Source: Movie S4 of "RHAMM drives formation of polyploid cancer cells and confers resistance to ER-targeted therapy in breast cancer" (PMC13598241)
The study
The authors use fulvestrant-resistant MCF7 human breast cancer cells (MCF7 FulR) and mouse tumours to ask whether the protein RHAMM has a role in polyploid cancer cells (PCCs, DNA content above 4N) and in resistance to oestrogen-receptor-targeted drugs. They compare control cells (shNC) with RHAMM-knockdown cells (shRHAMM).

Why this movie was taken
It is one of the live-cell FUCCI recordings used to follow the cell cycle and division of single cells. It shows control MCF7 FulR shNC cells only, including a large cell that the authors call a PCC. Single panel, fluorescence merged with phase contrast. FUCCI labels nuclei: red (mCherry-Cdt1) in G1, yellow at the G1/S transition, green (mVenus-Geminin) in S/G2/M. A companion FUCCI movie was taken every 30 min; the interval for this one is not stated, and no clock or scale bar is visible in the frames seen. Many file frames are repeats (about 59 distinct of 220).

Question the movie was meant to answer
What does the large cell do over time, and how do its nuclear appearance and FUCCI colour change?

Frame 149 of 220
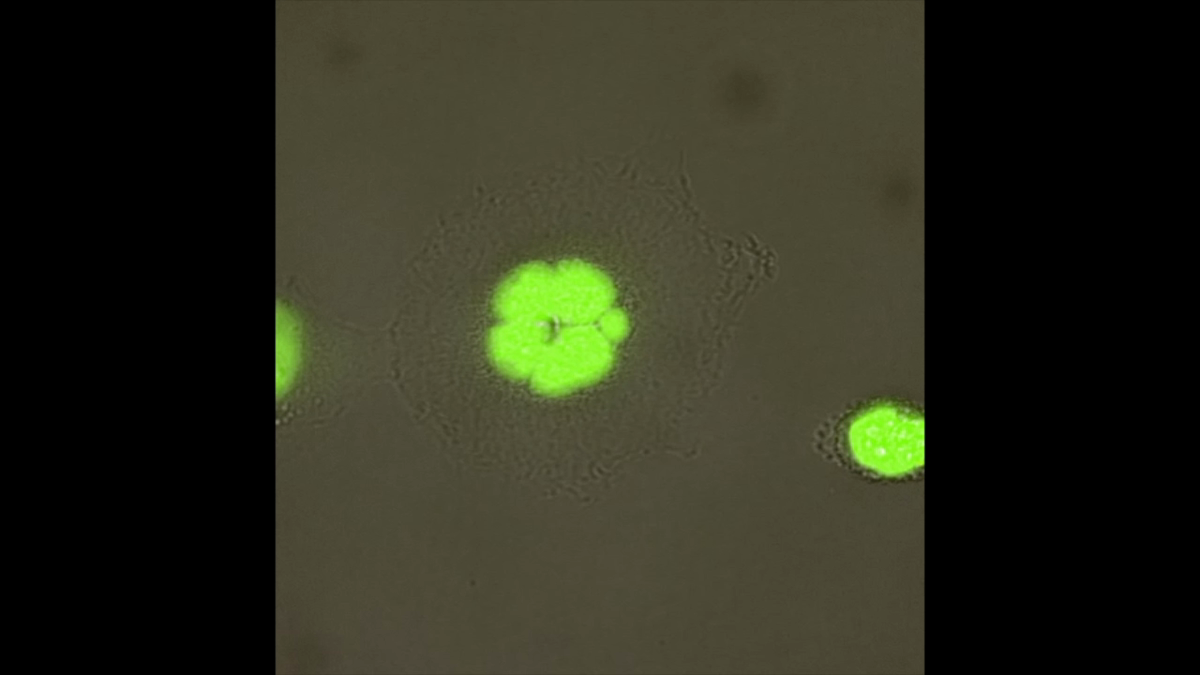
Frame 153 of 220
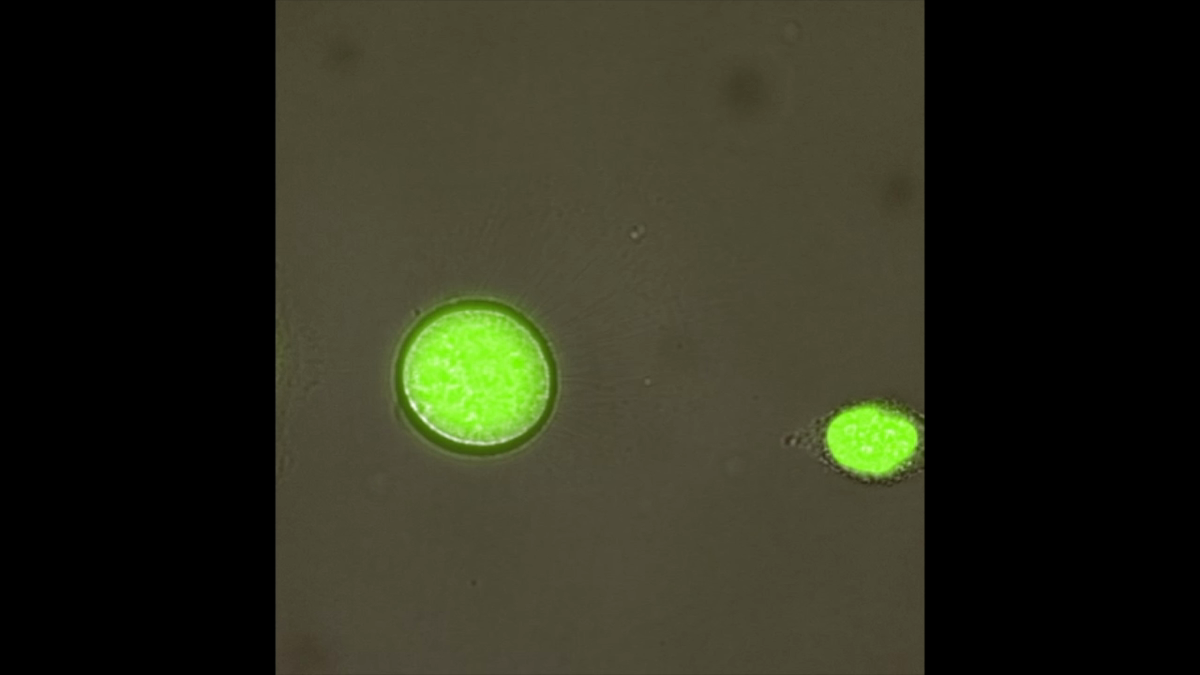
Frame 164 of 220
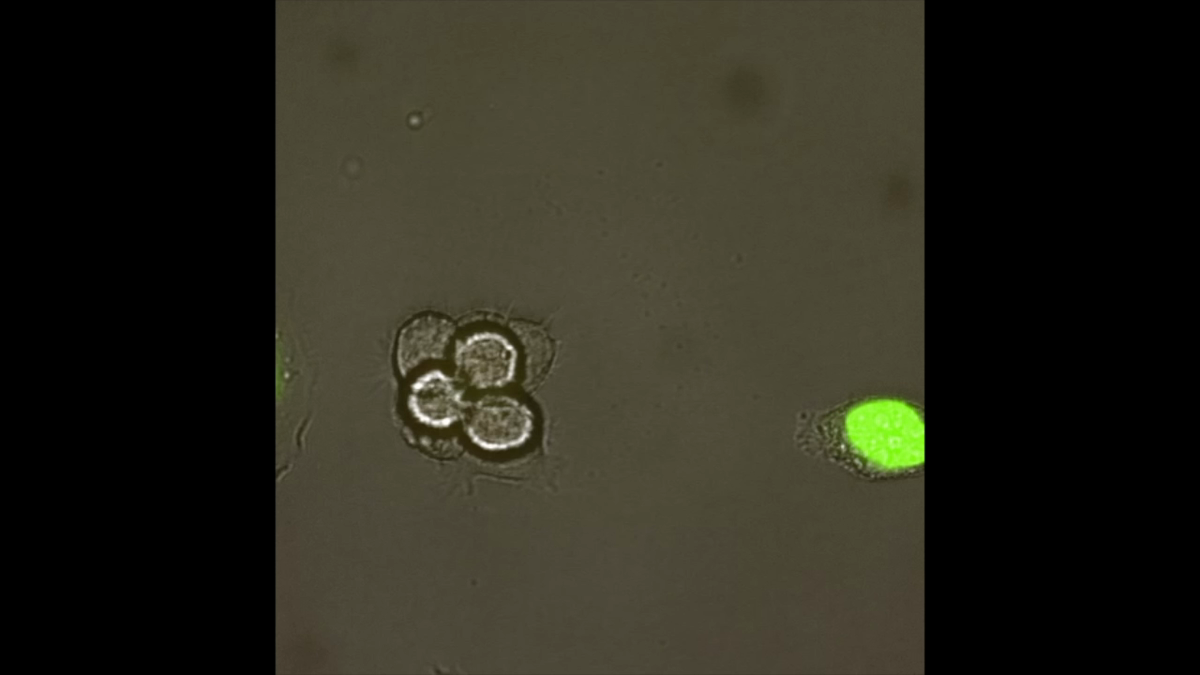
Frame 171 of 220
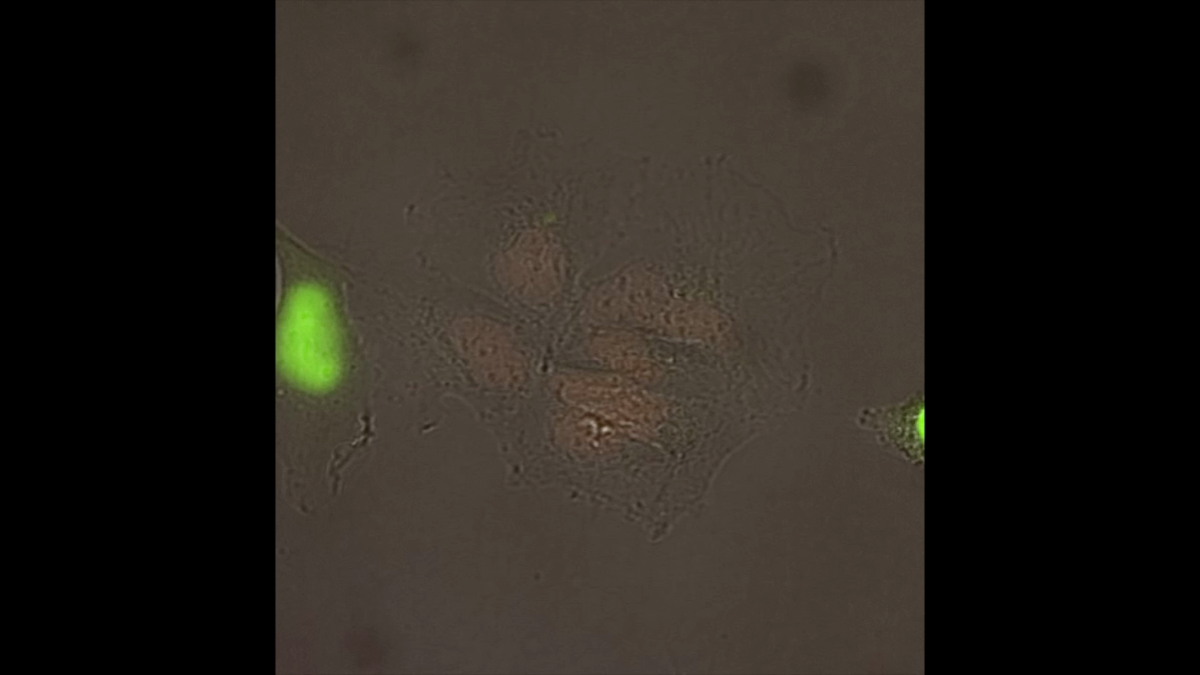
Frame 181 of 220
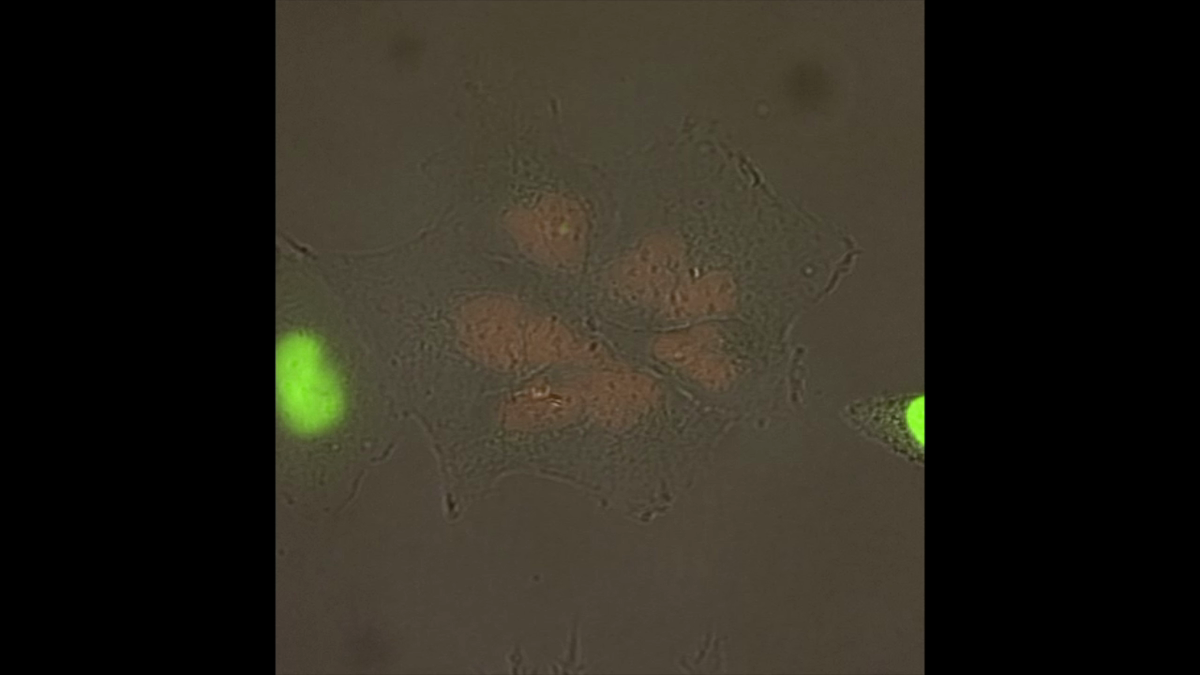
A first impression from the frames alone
Several cleavage lobes may merge back into one cell within one recorded image. Seen: at 164 the cell is cut into about five or six lobes, three of them round and refractile. At 168 only one round body remains, judged by eye about 1.5 times or more the diameter of any of those lobes, with a volume roughly that of the three combined. Flat nucleated cytoplasm already surrounds it. Inference: furrows between neighbouring lobes regressed soon after Geminin loss. This would place the return to multinucleation at a specific step and would not need cleavage to have failed from the start. Furrow regression is known after multipolar mitosis. Alternatively, one lobe lies on top of spread siblings and looks larger.

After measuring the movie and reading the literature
Division lobes clump again; merging unproven
A giant breast cancer cell cuts itself into about six lobes and one image later shows a single larger rounded body, but nuclei from that area end up in several separate cells, so full merging is unlikely and partial merging is possible but untested.

Three limits come first. Nothing in these movies marks the membrane of the S4 cell, the images are probably 30 minutes apart, and the paper's Fig. 3 could not be viewed. Whether furrows reopened is therefore untested.

What is seen holds up. A multinucleated giant cell enters mitosis, loses Geminin and cleaves. At frame 166 three refractile lobes of about 72 px sit among at least three flatter ones. In the next distinct image (168) a single rounded body remains, 107-119 px on the better measurements. Other measurements gave 121-154 px but were unreliable. The body is dimmer in phase than the lobes and may be flattened, so volume cannot prove that three lobes became one. Repeated frames do not explain it; the view shifts about 63 px only before 171.

The reading that the lobes merged into one cell is partly supported at most. In the following images, lines cross the place where the body stood and separate nuclei. Granules in the body's lower left appear to travel with a nucleus that is soon alone in its own bordered territory; that match is inference. By 186-190 there are three single-nucleus territories and a central multinucleated region. Full merger would need new borders to form in G1. About six lobes becoming about four territories suggests that some furrows were lost, but blebs, or daughters multinucleate from the start, could give the same count.

One faster case helps. In S5, a control giant cell imaged every 3 minutes, the lobed outline smooths within about 15 minutes (solidity 0.957 to 0.990), internal borders show as the glare falls, and the authors count three multinucleated daughters. A round body can thus be a clump. Two cautions apply: the images are saturated during smoothing, and the borders are tubulin signal, which could be cytoplasm between nuclei.

Clumping is not the rule. It was seen in 2 of 4 multi-lobed control divisions examined; both S1 cells went from lobes to about three bodies and then spread. The shRHAMM movies contain no comparable cell, so no role for RHAMM can be claimed. One lobe flattening above its siblings remains possible at about 0.22.

The paper reports the outcome, a new giant plus smaller progeny, but not, in the passages read, this intermediate. Rejoining of daughters after multipolar division is already published: in PMC4891019 four daughters fused into one, and in another division two of three fused. What remains is a small new instance. A membrane marker with z-stacks every few minutes would decide.

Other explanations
1) Full merger of the refractile lobes into one cell (first reader's strongest reading): about 0.2. For: body size is compatible; fusion after multipolar division is published (PMC4891019); the smooth S5 outline and its fall in area from 33,623 to 28,248 px (frames 66-72) also fit merging. Against: lines and separate single-nucleus cells emerge from the footprint; new borders would have to form in G1.
2) One lobe flattening above already spread siblings: about 0.22. For: lower refractility, flat nucleated cells already around it, nuclei could lie beneath it. Against: it needs 1.5-1.65 times any lobe's diameter. Not excluded.
3) Repeated or spliced frames or compression: about 0.03. The images are distinct, dust is fixed from 149 to 168, and the shift comes only at 171.
4) Cleavage never started: excluded at 166 by deep furrows and separate phase halos.
The remaining 0.05 is unassigned.

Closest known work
Nearest: PMC4891019 (opened by keyword passages). Chrysotile-treated LC-HK2 and RPE-1: multinucleated cells divide multipolarly into 2-4 daughters 'often followed by cell fusion'; in Fig. 3C four daughters fuse into one multinucleated cell, and in Fig. 3E two of three fuse; septin 9 is mislocalised. Same: lobes rejoin after multipolar division. Different: asbestos fibres, other cells, no FUCCI. What is left as new is small: a clumped stage in two fulvestrant-resistant MCF7 giant cells, from which both single- and multi-nucleate territories emerge in one (S4).
PMC6721694 (opened): heat-stressed MCF-7; cytokinesis failure and cell fusion feed multipolar division; no clumped stage in the passages read.
PMC9957731 (opened): giant-cell organoids with membrane marker; internal cells lose membranes; different geometry.
PMC2289843 (opened) and PMC3208627 (opened): multipolar mitosis; no lobe fusion in the passages read.
PMC13325660 (not opened, abstract only): spontaneous multipolar mitosis with polyploid or variable progeny.

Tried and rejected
Ellipse fits of the body (121-138 px, poor residuals) and the loosest texture threshold (154 px) were rejected, although both give a larger body than I report. Volume bookkeeping was rejected because height is unknown. S5 solidity was measured at one threshold only, the change is small (0.957 to 0.990), and it falls again to 0.946 by frame 88 as the cell dims and spreads; with saturation a smooth outline was not taken as fusion. Both S1 multi-lobed divisions go against clumping as a rule. Later clustering of S1 nuclei (74-77) may be migration and overlap. S2 and S6 were rejected as controls because no comparable cell appears in sampled frames.

